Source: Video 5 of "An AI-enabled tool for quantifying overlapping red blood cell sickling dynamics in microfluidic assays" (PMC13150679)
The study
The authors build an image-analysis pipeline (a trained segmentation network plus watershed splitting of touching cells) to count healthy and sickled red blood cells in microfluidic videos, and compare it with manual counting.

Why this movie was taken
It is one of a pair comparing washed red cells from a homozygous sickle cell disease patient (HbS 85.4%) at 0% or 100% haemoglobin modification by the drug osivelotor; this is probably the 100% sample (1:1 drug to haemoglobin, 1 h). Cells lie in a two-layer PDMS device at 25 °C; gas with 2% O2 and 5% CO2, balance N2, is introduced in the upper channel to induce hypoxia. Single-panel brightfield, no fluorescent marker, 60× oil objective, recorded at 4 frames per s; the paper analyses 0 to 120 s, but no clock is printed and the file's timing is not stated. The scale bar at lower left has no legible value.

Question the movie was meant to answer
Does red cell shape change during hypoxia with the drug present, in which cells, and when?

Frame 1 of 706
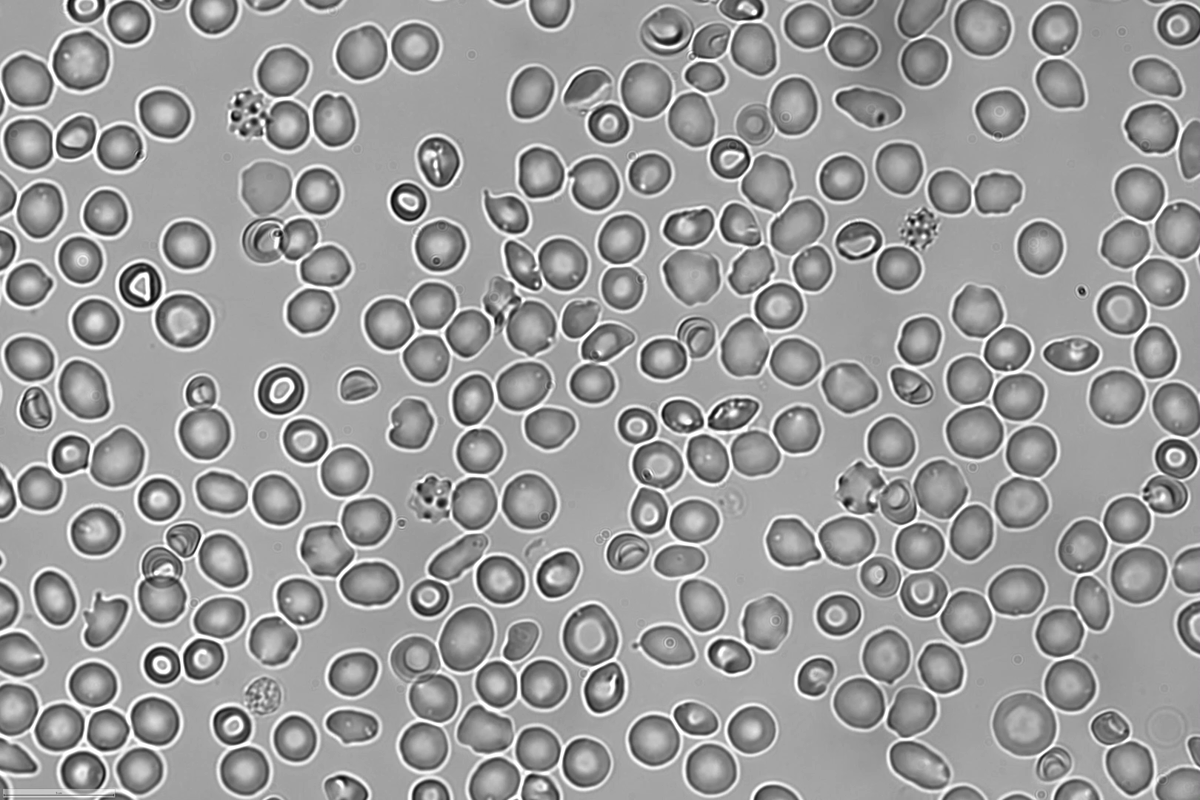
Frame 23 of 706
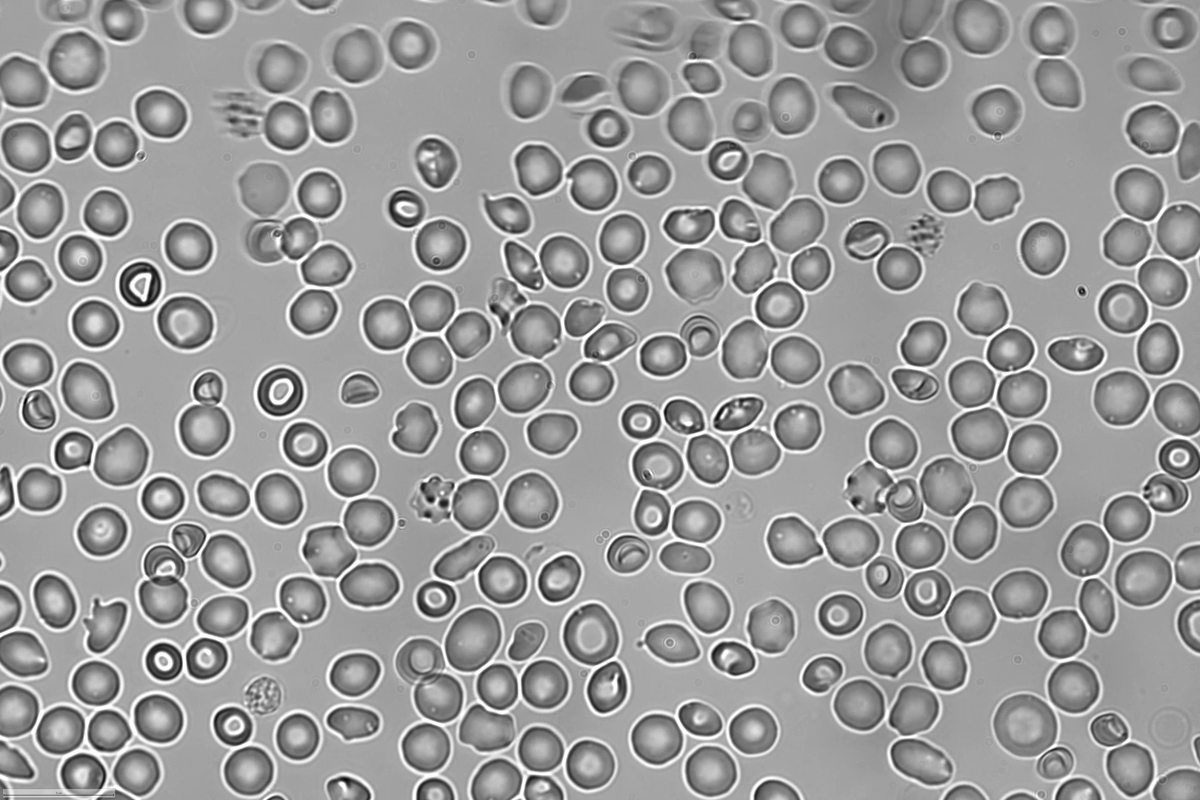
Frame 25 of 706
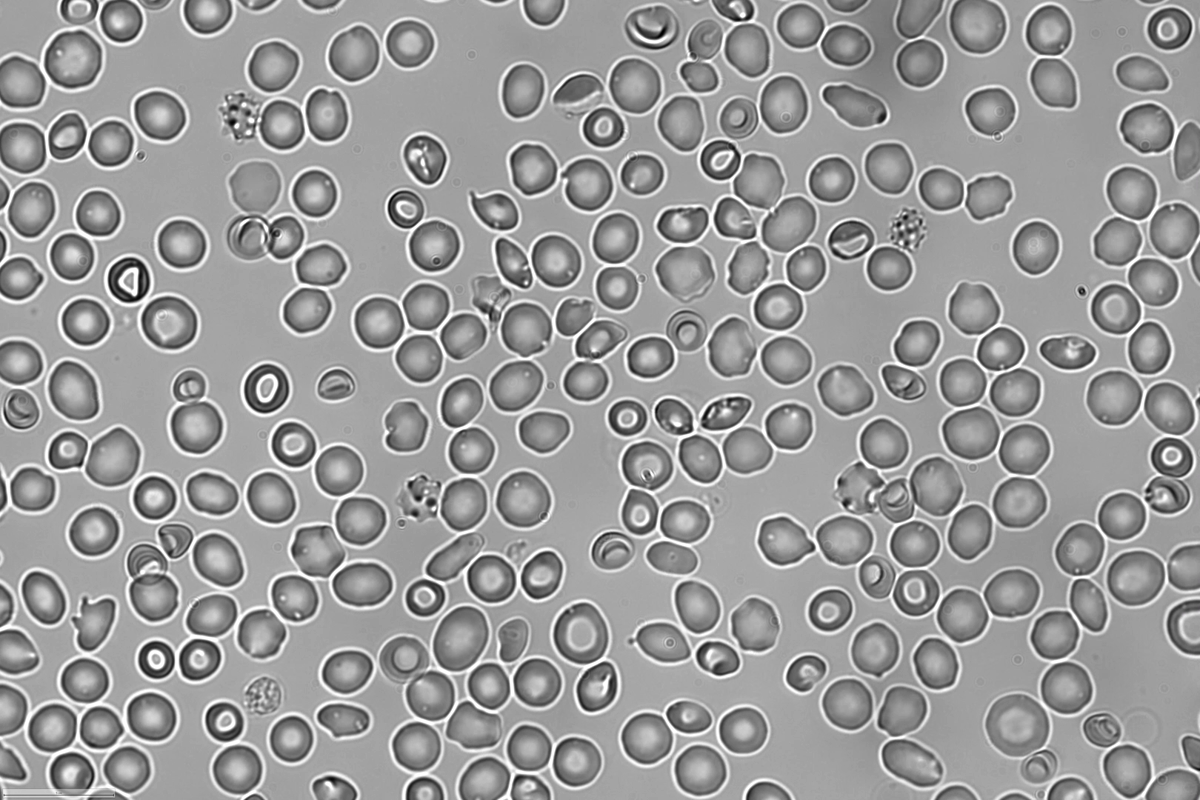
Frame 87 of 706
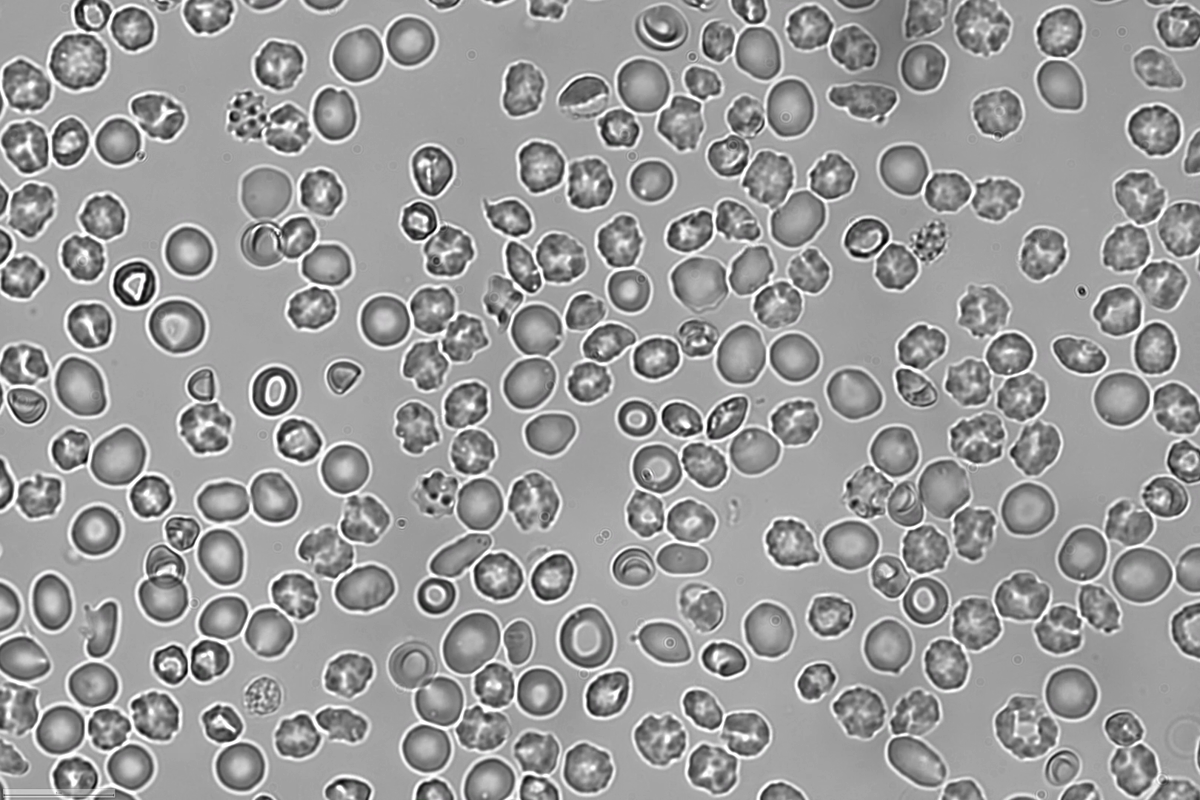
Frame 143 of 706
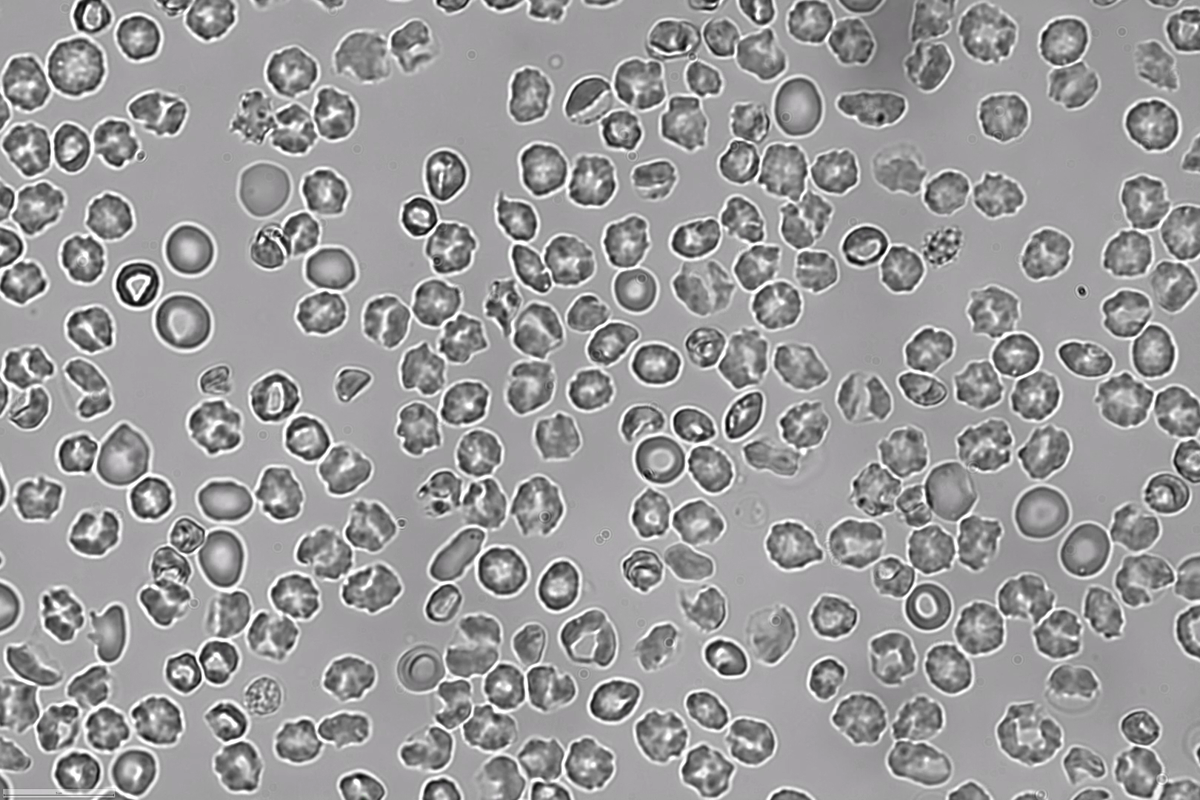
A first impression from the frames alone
Near-universal sickling and full reversal argue this is the untreated sample, not the fully osivelotor-modified one. The frames show smooth discs at frame 1, widespread scalloping by frame 87, about nine in ten sickled by frame 143, a plateau to about frame 513, and near-complete recovery by frame 559. Osivelotor is known to hold haemoglobin in the R state. Full modification should leave too little T-state HbS for such fast, wide conversion. The paired movie, compared in earlier notes, sickles far less and later. The inference is that the assumed labels are swapped. The alternative, that full nominal modification fails to protect at 2% O2, would matter more.

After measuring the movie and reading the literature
Fast, reversible sickling marks the untreated sample
In this film 107 of 117 followed red cells lost their smooth shape within about 30 seconds and nearly all recovered later, matching the paper's no-drug sample, so only the supplied notes mislabelled it as drug-treated.

The first reader was right about what happens and which sample this is, but the explanation is ordinary: the movie is the paper's no-drug control. Two tests could not be run: I had no author metadata, and the match to the printed figure was made by eye.

At first nearly all cells are smooth discs. I followed 117 of them and scored how uneven each looks around its own centre. Altered cells numbered 1 at frame 41, 69 at frame 81, 107 at frame 121 and 110 at frame 145, and stayed near that level to frame 505. Then the process reversed: 107 at frame 513, 20 at 529, 9 at 545. The count crept back to 17 at frame 577, which speaks against complete reversal. I looked at those 17: none is scalloped, and most markers had slipped off smooth cells; a few could not be judged. Recovery reaches the right of the field before the left. Camera jumps at frames 25 and 463 fall outside both transitions.

The sister movie, s006, differs: 36 of 151 cells were altered at frame 481, falling to 15 at frame 529 and then 20-22, a partial recovery by score. Similar timing suggests a scheduled return of oxygen, but that cause is inferred.

The paper settles the identity. Figure 5A, labelled 0% drug, shows this field; Figure 5B, labelled 100%, shows that of s006. This movie lies 0.025 rms from the 0% curve and 0.70 from the 100% curve; s006 is the mirror image. At other thresholds the ranking holds, though the fit loosens, to 0.046 here and 0.097 for s006. Files s002 to s004 match Figure 4's three cases, so s005 is Video 4, which the text assigns to 0%. Figures 7 and 8 report only segmentation quality for this case.

The 'probable 100%' label in the background is therefore wrong. I found no sign that the authors swapped figure or video labels, although one sentence wrongly calls Figure 5A 100%. Actual drug modification was not tested here. The R-state argument is not proof: the treated sample still reaches 21% in the paper.

The source figures opened do not plot recovery after 120 s. It is known nonetheless: a similar assay followed 120 s of sickling by 30 s of unsickling and found unsickling much faster (PMC11008125). Nothing biological is left as new.

Limits: times assume 4 frames per second; misshapen cells were excluded; three movies were compared by eye.

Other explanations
(a) Fully modified cells unprotected at 2% O2, this file being the 100% sample as the authors label it: contradicted by Fig. 5 labels, field match and curves; <1%. (b) The authors swapped the samples throughout: no modification assay was found in the passages read, so not excluded by measurement, but it would require the drug to promote sickling; about 1%. (c) Focus or drift artefact: rejected; cells change one by one, camera jumps fall elsewhere, and the same score stays low in s006. (d) s006 sickles less only because it is denser: s004 is denser (N=417) yet reaches about 95%, so density alone does not explain it; the patient may differ.

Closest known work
PMC13150679 (source, opened): same movie, same 0-120 s sickling curve; recovery not plotted. PMC11008125 (opened by passages; its figures not viewed): similar assay at 2% O2 for 120 s then 30 s of unsickling, with vehicle and voxelotor sickled fractions; states that unsickling is much faster than sickling. It differs in drug (voxelotor, 30% target modification) and analysis. Nothing biological is left as new; what is left is the relabelling of this file. PMC5367819 (not opened, abstract only): models sickle cells under transient hypoxia.

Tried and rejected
Whole-image texture did not separate states. Earlier segmentation and seeding schemes were discarded for missed cells, rim or background seeds. One tracking run returned nothing. Phase-correlation drift locked to zero and was uninformative. Automatic seeding failed on s003, so s002-s004 were judged by eye. Threshold 3 fits s006 poorly (12/151 already positive at frame 1; rms 0.097 to 5B).

